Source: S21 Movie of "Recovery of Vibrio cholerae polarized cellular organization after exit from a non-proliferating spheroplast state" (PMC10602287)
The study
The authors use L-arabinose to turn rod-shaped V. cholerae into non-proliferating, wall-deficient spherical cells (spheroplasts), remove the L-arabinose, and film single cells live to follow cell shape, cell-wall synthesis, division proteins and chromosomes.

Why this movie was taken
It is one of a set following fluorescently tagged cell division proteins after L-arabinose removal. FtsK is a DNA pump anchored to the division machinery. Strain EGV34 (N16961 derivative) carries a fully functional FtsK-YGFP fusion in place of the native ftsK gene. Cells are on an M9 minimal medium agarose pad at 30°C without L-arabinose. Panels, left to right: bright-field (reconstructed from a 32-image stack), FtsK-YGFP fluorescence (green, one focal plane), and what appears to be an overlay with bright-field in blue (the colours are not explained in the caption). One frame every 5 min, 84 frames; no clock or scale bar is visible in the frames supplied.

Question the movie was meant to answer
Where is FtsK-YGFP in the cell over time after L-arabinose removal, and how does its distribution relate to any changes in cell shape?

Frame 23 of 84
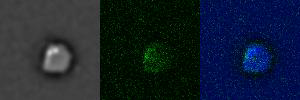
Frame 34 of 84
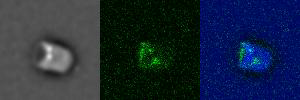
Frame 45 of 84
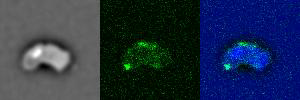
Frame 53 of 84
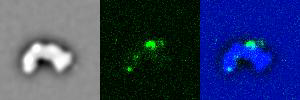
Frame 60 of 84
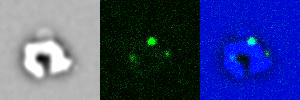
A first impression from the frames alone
FtsK lines the pocket mouth as a band that shortens to a point as the pocket closes, like a cytokinetic ring sealing an engulfment. Seen: FtsK-YGFP forms a straight edge band across the pocket mouth (frames 34-38), becomes a shorter tip cluster while a rim bounds the pocket (41-43), and is a compact tip focus when the pocket has lost contrast (45-50). It then fades without a cell being cut off there. Known: FtsK normally sits in a closing ring at midcell. Inference: division proteins may assemble on the leading rim of inner membrane and close a periplasm-filled cavity, using division machinery for membrane closure rather than cell separation. FtsK could instead be carried passively on the curved rim. The pocket's identity is not labelled here.

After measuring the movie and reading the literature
FtsK marks the closing periplasm-pocket mouth
In the one filmed cell, a DNA-pump protein normally found at division sites lines the mouth of a closing pocket and later shows as a dot where the pocket disappears; the source paper already reports this location, and whether the protein helps to close the pocket is untested.

Whether FtsK helps to close the pocket is untested: no FtsK mutant, no FtsK imaging in ftsZ84 cells, no 3D membrane imaging and no neutral membrane protein are available. What can be judged is where FtsK is, in one cell.

When V. cholerae spheroplasts return to growth, most engulf a lopsided excess of periplasm. In the one dual-label cell examined (S1), the notch that closes into a hole contains periplasmic mCherry. The pocket in the FtsK movie looks alike and is probably periplasm, though unlabelled.

In 1 of 1 FtsK cell the observation holds. A faint edge line at frames 30-32 becomes a clear line across the mouth at 36-38 (10.8-17.7 px), a 6.6-10.6 px patch at the new tip at 39-43 as a rim encloses the hole, and a 4.9-6.2 px spot at 44-51 as the hole fades. The spot is gone by frame 57 and the arm is not cut off. The opposite edge is not enriched.

Several measurements weaken the word 'contracts'. The shortening is not monotonic, a fixed threshold gives longer lengths at frames 43, 50, 52 and 53, frame 37 has another black level, and integrated signal falls by about 40% while the peak hardly changes. Loss of FtsK or defocus could give the same picture. A stronger dorsal cluster also forms where a vesicle later emerges, so the mouth is not a unique site.

The first reader's idea that the division machinery closes the pocket is not supported for FtsZ. In 1 of 1 FtsZ cell there is no sustained cluster at the mouth, although brief lip signal appears around frames 79 and 94-96. In 1 of 1 ftsZ84 cell at 42 C the pocket still encloses and disappears. FtsK may be a passenger: in 1 of 1 PBP1a cell that wall synthase lines the same edge, but it is not a neutral control.

The paper already reports the finding. FtsK 'encircled the periplasmic excess until its elimination'; it is placed at the leading edge, with a possible fusion role and a caveat about recruitment, and with FtsZ independence and SpoIIIE cited. Fig 3C shows this cell. The nearest outside paper opened describes SpoIIIE following the leading edge of closing septa. Only a one-cell time course is added.

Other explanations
1. Passive or recruited passenger on the rim (curvature, lipid, new wall or another protein): about 50%. For: PBP1a-sfGFP also concentrates along the pocket edge in 1 of 1 cell (S13 frames 53-72); the authors cannot exclude recruitment by another protein. Against: FtsK also marks the extrusion site; FtsZ shows no sustained enrichment at the mouth; PBP1a at the tip looks broad at frames 78-84 (by eye). PBP1a is itself implicated in engulfment (cefsulodin, Fig 2A), so it is not a neutral control.
2. An FtsZ-based cytokinetic ring closes the pocket: about 7%. Against: 1 of 1 ftsZ84 cell closes it at 42 C and 1 of 1 FtsZ cell lacks a sustained mouth cluster; the paper reports FtsZ and FtsI only at constrictions. For or open: possible residual FtsZ84 activity, brief FtsZ lip signals at frames 79 and 94-96, and no specific FtsI block seen.
3. The line-to-spot change is mainly projection, defocus or loss of FtsK rather than contraction: about 35%. For: one focal plane, tip rotation as the cell bends, non-monotonic lengths, and falling integrated signal. Against: the half-height spot stays compact over frames 44-51 and its start coincides with the pocket fading.
4. Simple polar aggregate at the new tip: about 10%. Against: it begins as a line and vanishes by frame 57.
Rival 3 concerns the shape change only and can be true together with the others.

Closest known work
Nearest: PMC10602287 (source; opened): the same localization, same cell and same fusion proposal. Left as new: only the measured line-to-point time course, in one cell.
PMC3646729 (opened, passages): SpoIIIE, the FtsK relative, forms clusters and rings following the leading edge of closing septa in B. subtilis; fusion and checkpoint roles discussed. Differs: septal and FtsZ-linked, not periplasm engulfment.
PMC8274934 (opened, passages only; abstract): FisB cluster at the engulfment pole at fission; same kind of point accumulation, unrelated protein.
PMC3870252 (opened, passages only): FtsK hexamers at E. coli midcell; no pocket.
PMC24474 (Sharp & Pogliano 1999; could not be opened; title only from a reference list): SpoIIIE in the final stages of spore engulfment; probably the closest functional precedent, unread.
PMC11975371 (abstract only): FtsK in FtsZ-less Chlamydia; division, not engulfment.

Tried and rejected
Automatic bright-field pocket depth: tracked the concave flank, discarded. Fixed-threshold band length: disagrees with half-height length at frames 43, 50, 52 and 53; kept and reported as a limit. Noise, duplicated frames and panel misalignment as the source of the band: rejected. BF and green centroids differ in frames 22-36 by up to about 5 px; probably because the thresholded mask shrinks onto the FtsK-rich side, not tested separately. S20 (FtsI) as a negative control: not usable, no comparable pocket in frames viewed.

